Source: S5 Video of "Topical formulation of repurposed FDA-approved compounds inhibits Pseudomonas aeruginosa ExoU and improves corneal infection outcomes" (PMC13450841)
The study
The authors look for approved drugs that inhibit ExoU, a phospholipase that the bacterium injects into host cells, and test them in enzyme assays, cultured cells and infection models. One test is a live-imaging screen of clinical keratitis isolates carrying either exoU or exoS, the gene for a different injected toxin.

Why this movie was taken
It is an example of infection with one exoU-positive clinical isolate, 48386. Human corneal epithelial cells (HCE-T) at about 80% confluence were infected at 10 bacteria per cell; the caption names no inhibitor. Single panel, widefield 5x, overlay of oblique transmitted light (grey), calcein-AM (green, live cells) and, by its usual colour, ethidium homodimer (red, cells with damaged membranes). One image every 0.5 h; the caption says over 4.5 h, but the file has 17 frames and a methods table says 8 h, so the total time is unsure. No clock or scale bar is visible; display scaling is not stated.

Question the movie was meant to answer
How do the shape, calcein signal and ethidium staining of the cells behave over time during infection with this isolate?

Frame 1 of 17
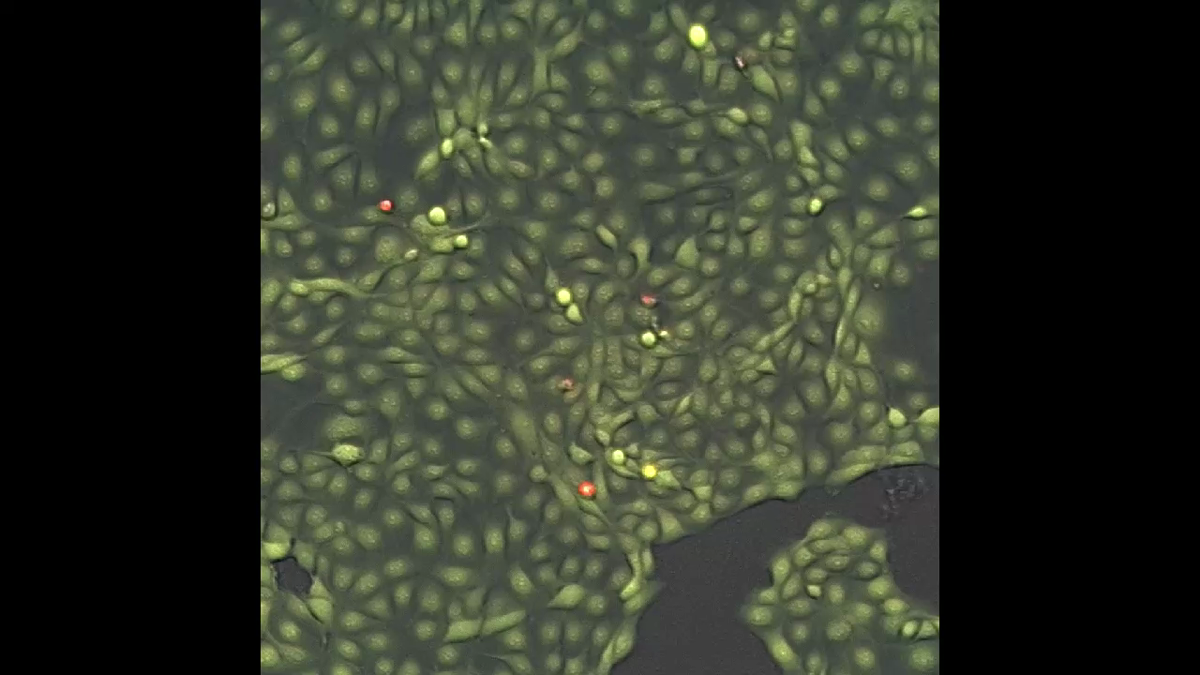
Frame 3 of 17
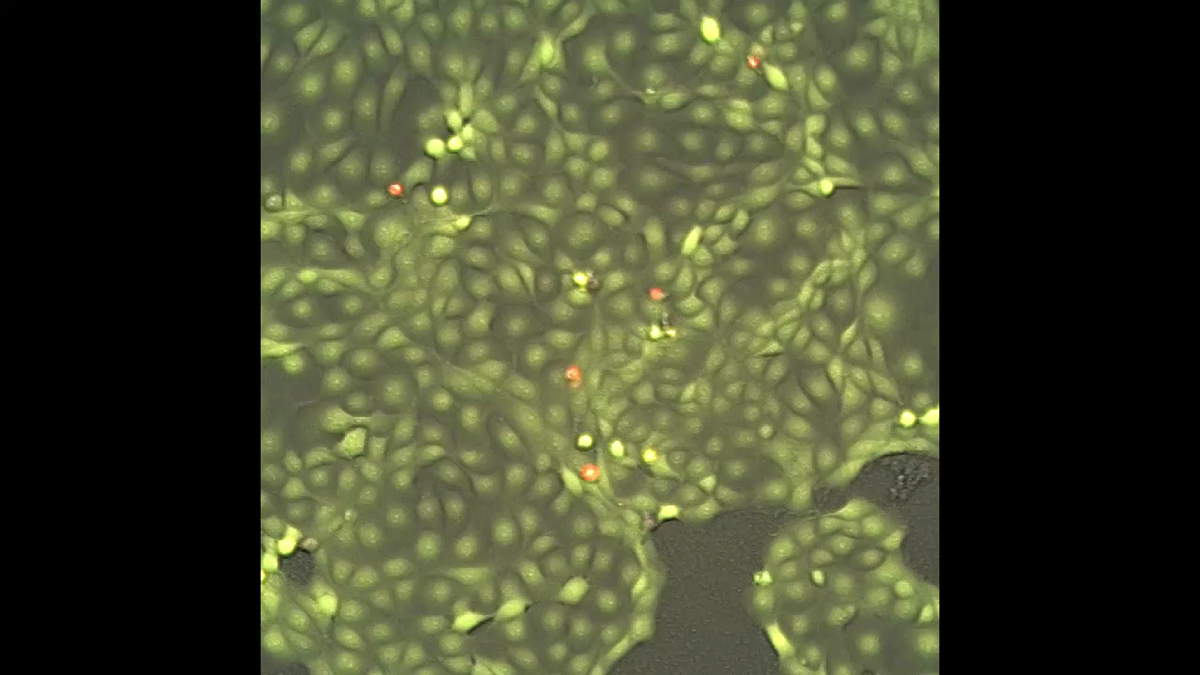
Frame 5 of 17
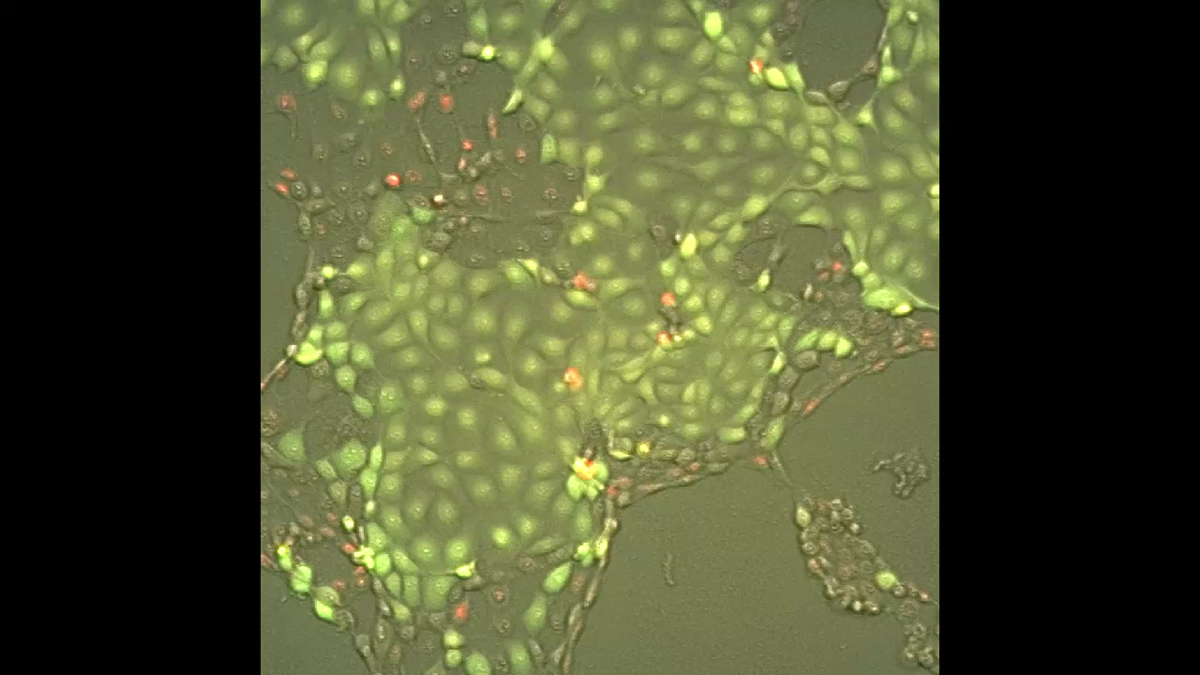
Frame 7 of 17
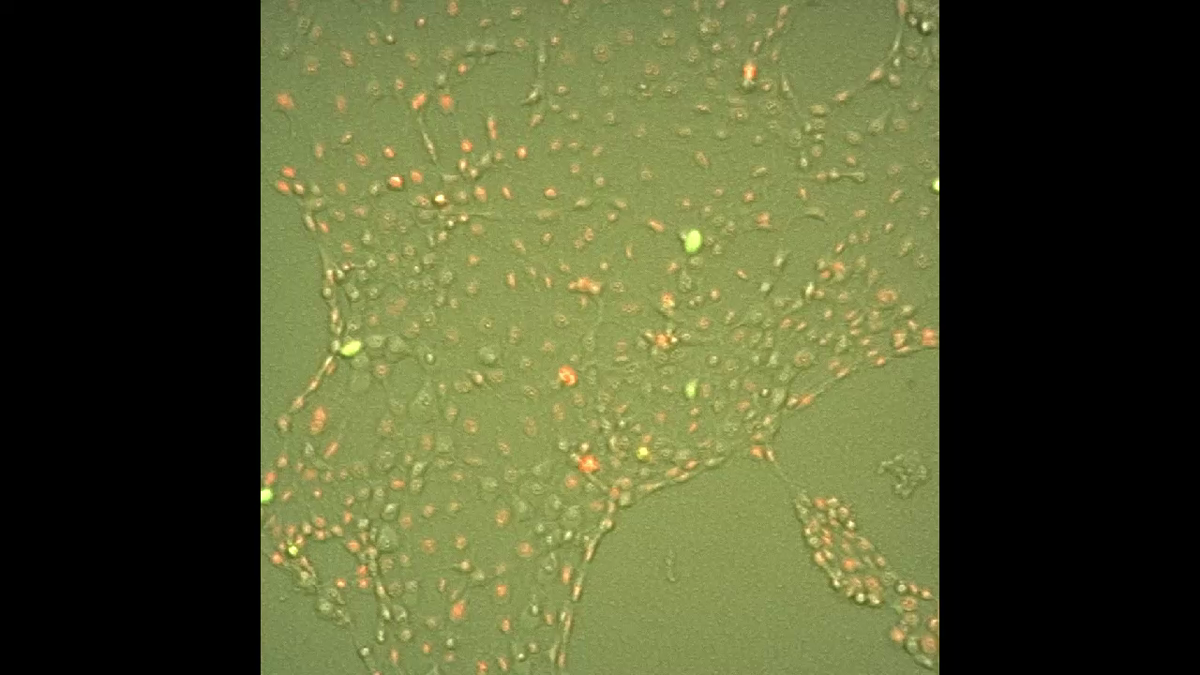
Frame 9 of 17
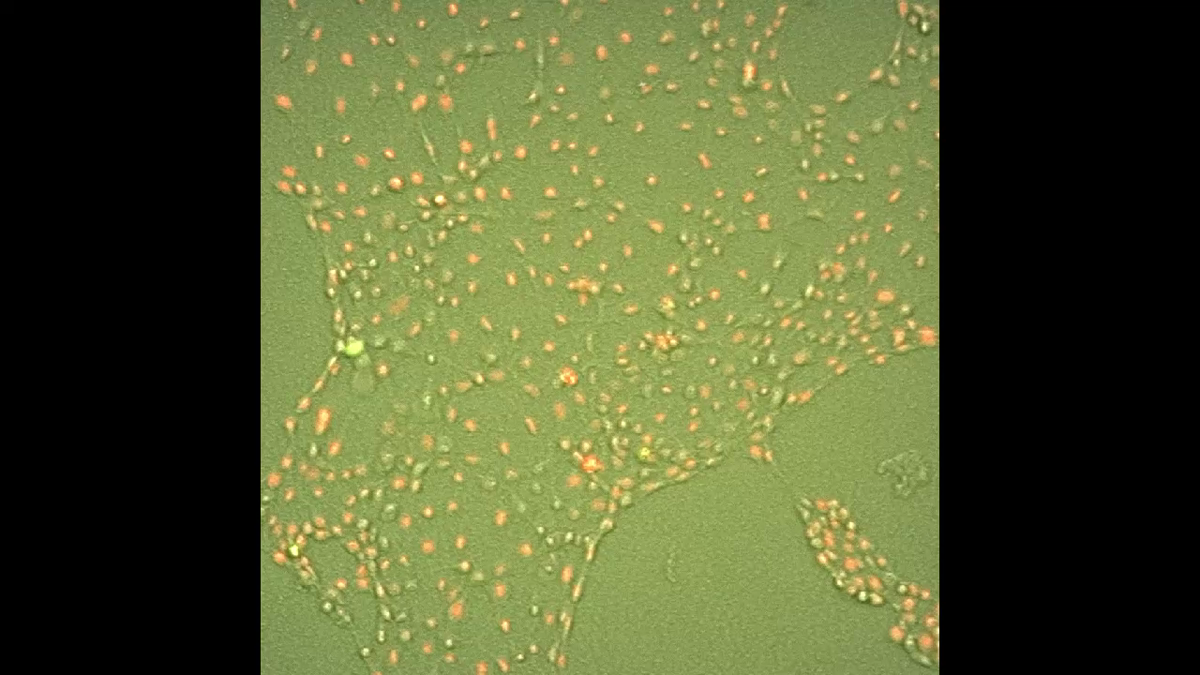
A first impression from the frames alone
Cells that were already dead or rounded before the lysis wave keep ethidium to the end, while nuclei of cells killed in the wave lose it. Seen: the few bodies still clearly holding ethidium in frame 17 lie, within small shifts, where frames 1 to 4 already showed ethidium-positive or compact, calcein-bright rounded cells. The hundreds of flat cells that emptied in frames 5 to 7 stained later, then spread and faded from about frame 14. The longest-dead cells therefore keep their stain best, which argues against simple bleaching, dye depletion or time since death. Established: apoptotic or pyknotic chromatin is highly compacted, whereas lytic death can leave decondensed, accessible chromatin. Inference: the route of death, or shielding within rounded clumps, may decide whether DNA survives the infected medium. The notes mention persistent bodies but not their origin.

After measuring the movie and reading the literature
Two early-dead cells outlast the stain fade
When almost all nuclei in an infected corneal cell sheet lose their dead-cell stain late in the movie, two of the five cells already dead in the first frame keep theirs in full, but the other three lose most of it and cells that were merely rounded at the start lose it too.

The tests that would settle cause, namely a fresh DNA dye, an apoptosis marker, pre-killed cells and raw unclipped channels, cannot be run on this file. What follows is about stain retention only.

The first reader noticed that the last ethidium-holding bodies lie where dead or rounded cells sat at the start. That holds for the two clearest bodies and fails as a rule. Two of five bodies already ethidium-positive in frame 1 keep their stain in full to frame 17. The other three keep 31-43%, partly as refractile debris. None of five bodies that turned positive by frame 4 keeps it. Of thirteen calcein-bright bodies in frame 1, none was found to retain more than 48%, although several could not be followed securely. So 'dead or rounded before the wave' is too broad a group.

The contrast for the two survivors is nevertheless real. After lysis in frames 5-7, nuclei stain slowly, peak near frame 13, then enlarge and fade. Of 350 wave-killed nuclei, the median keeps 5% and none exceeds 48%. Because two bodies in the same field hold 86-107%, uniform bleaching, dye depletion or display rescaling cannot alone explain the fade. Hidden saturation in the survivors remains possible, although clipped wave nuclei still fade. Age since death is not the driver: nuclei lysed by frame 5 kept slightly more than later ones.

The exoS+ companion movie gives no repeat. One frame-1 dead body fades while one cell that stained near frame 9, packed in the same clump, stays bright. The exposed frame-1 body did outlast a ballooned, later-stained nucleus. A second frame-1 body cannot be scored because overlying calcein masks it.

The best guess is that compactness or shelter of the individual body matters more than time of death. Crowded wave nuclei keep slightly more. Against this, one survivor looks isolated, spot width predicts nothing, and several compact calcein-bright bodies faded. Route of death, pyknotic versus lytic, overlaps with compactness and is not excluded.

The source paper treats the movie as calcein loss and membrane rupture, and its two figures of this experiment plot live-cell area and rounding. The response letters do not mention late ethidium loss. Clearing of necrotic DNA by nucleases is established, and persistence of dense nuclei is textbook pathology. What is left is a small, two-body example. Its practical message, that late ethidium counts here would undercount the dead, rests on the population fade rather than on these bodies.

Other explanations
(a) Route of death, pyknotic/apoptotic versus lytic (about 25%). For: 5 of 5 frame-1 bodies above the wave's 98th percentile; the two survivors are compact. Against: only 2 of 5 truly hold; 0 of 5 bodies positive by frame 4 hold; S6 body fades. No marker of route. Overlaps with compaction and cannot be separated from it here.
(b) More starting signal with hidden saturation (about 20%). For: survivors clip in an 8-bit overlay. Against: clipped wave nuclei fall to median 0.05, the brightest decile to 0.03. Not excluded without raw data.
(c) Uniform bleaching, dye depletion or rescaling as sole cause (under 5%). Against: two bodies in the same field hold 86-107% while the median falls to 5%.
(d) Focus as sole cause (about 5%). For: late frames are soft and round bodies sit higher. Against: integrated signal falls too.
(e) Time since death: unlikely as the driver. Nuclei lysed by frame 5 keep slightly more than later ones (median 0.078, n=140, versus 0.040, n=118, p=0.0009), the opposite of age-driven loss, but the effect is tiny and mixed with position.

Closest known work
PMC8323900 (opened passages), nearest: states that serum nucleases dissolve genomic DNA within and expelled from primary and secondary necrotic cells. Same: dead-cell chromatin is cleared. Differs: purified mouse enzymes, no infection, no early-dead versus lysed comparison.
PMC7886320 (opened passages): same group's HCE-T, ExoU, calcein/ethidium assay; margin cells ethidium-positive at 24 h with moxifloxacin at the MIC. Differs: antibiotic, end point, no stain loss described.
PMC3846476 (not opened, abstract): DNase gamma fragments DNA in necrosis; no stain tracking.
PMC8044376 (not opened, abstract): P. aeruginosa AprA degrades NET components; not nuclei.
Left as new: only the observation that 2 of 5 pre-dead bodies keep full stain while 350 lysed nuclei lose it in one field. Dense pyknotic chromatin and fading nuclei (karyolysis) are established.

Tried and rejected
Automatic neighbours of the lower survivor collapsed onto it (false survivors) and were excluded in a check. Two frame-4 seeds near (373,507) were dropped as untrackable; duplicates at (339,470) and (35,528) merged. In a check versus a check the mid-sheet body (301,295) scored 0.38 versus 0.16 because different ring or debris points were picked; either way it mostly faded. Brightness as cause: brighter nuclei lost more (rho -0.33, a check, before exclusions). Spot width: no relation. My first reading that both S6 frame-1 bodies fade was withdrawn for one of them after the single-channel check.

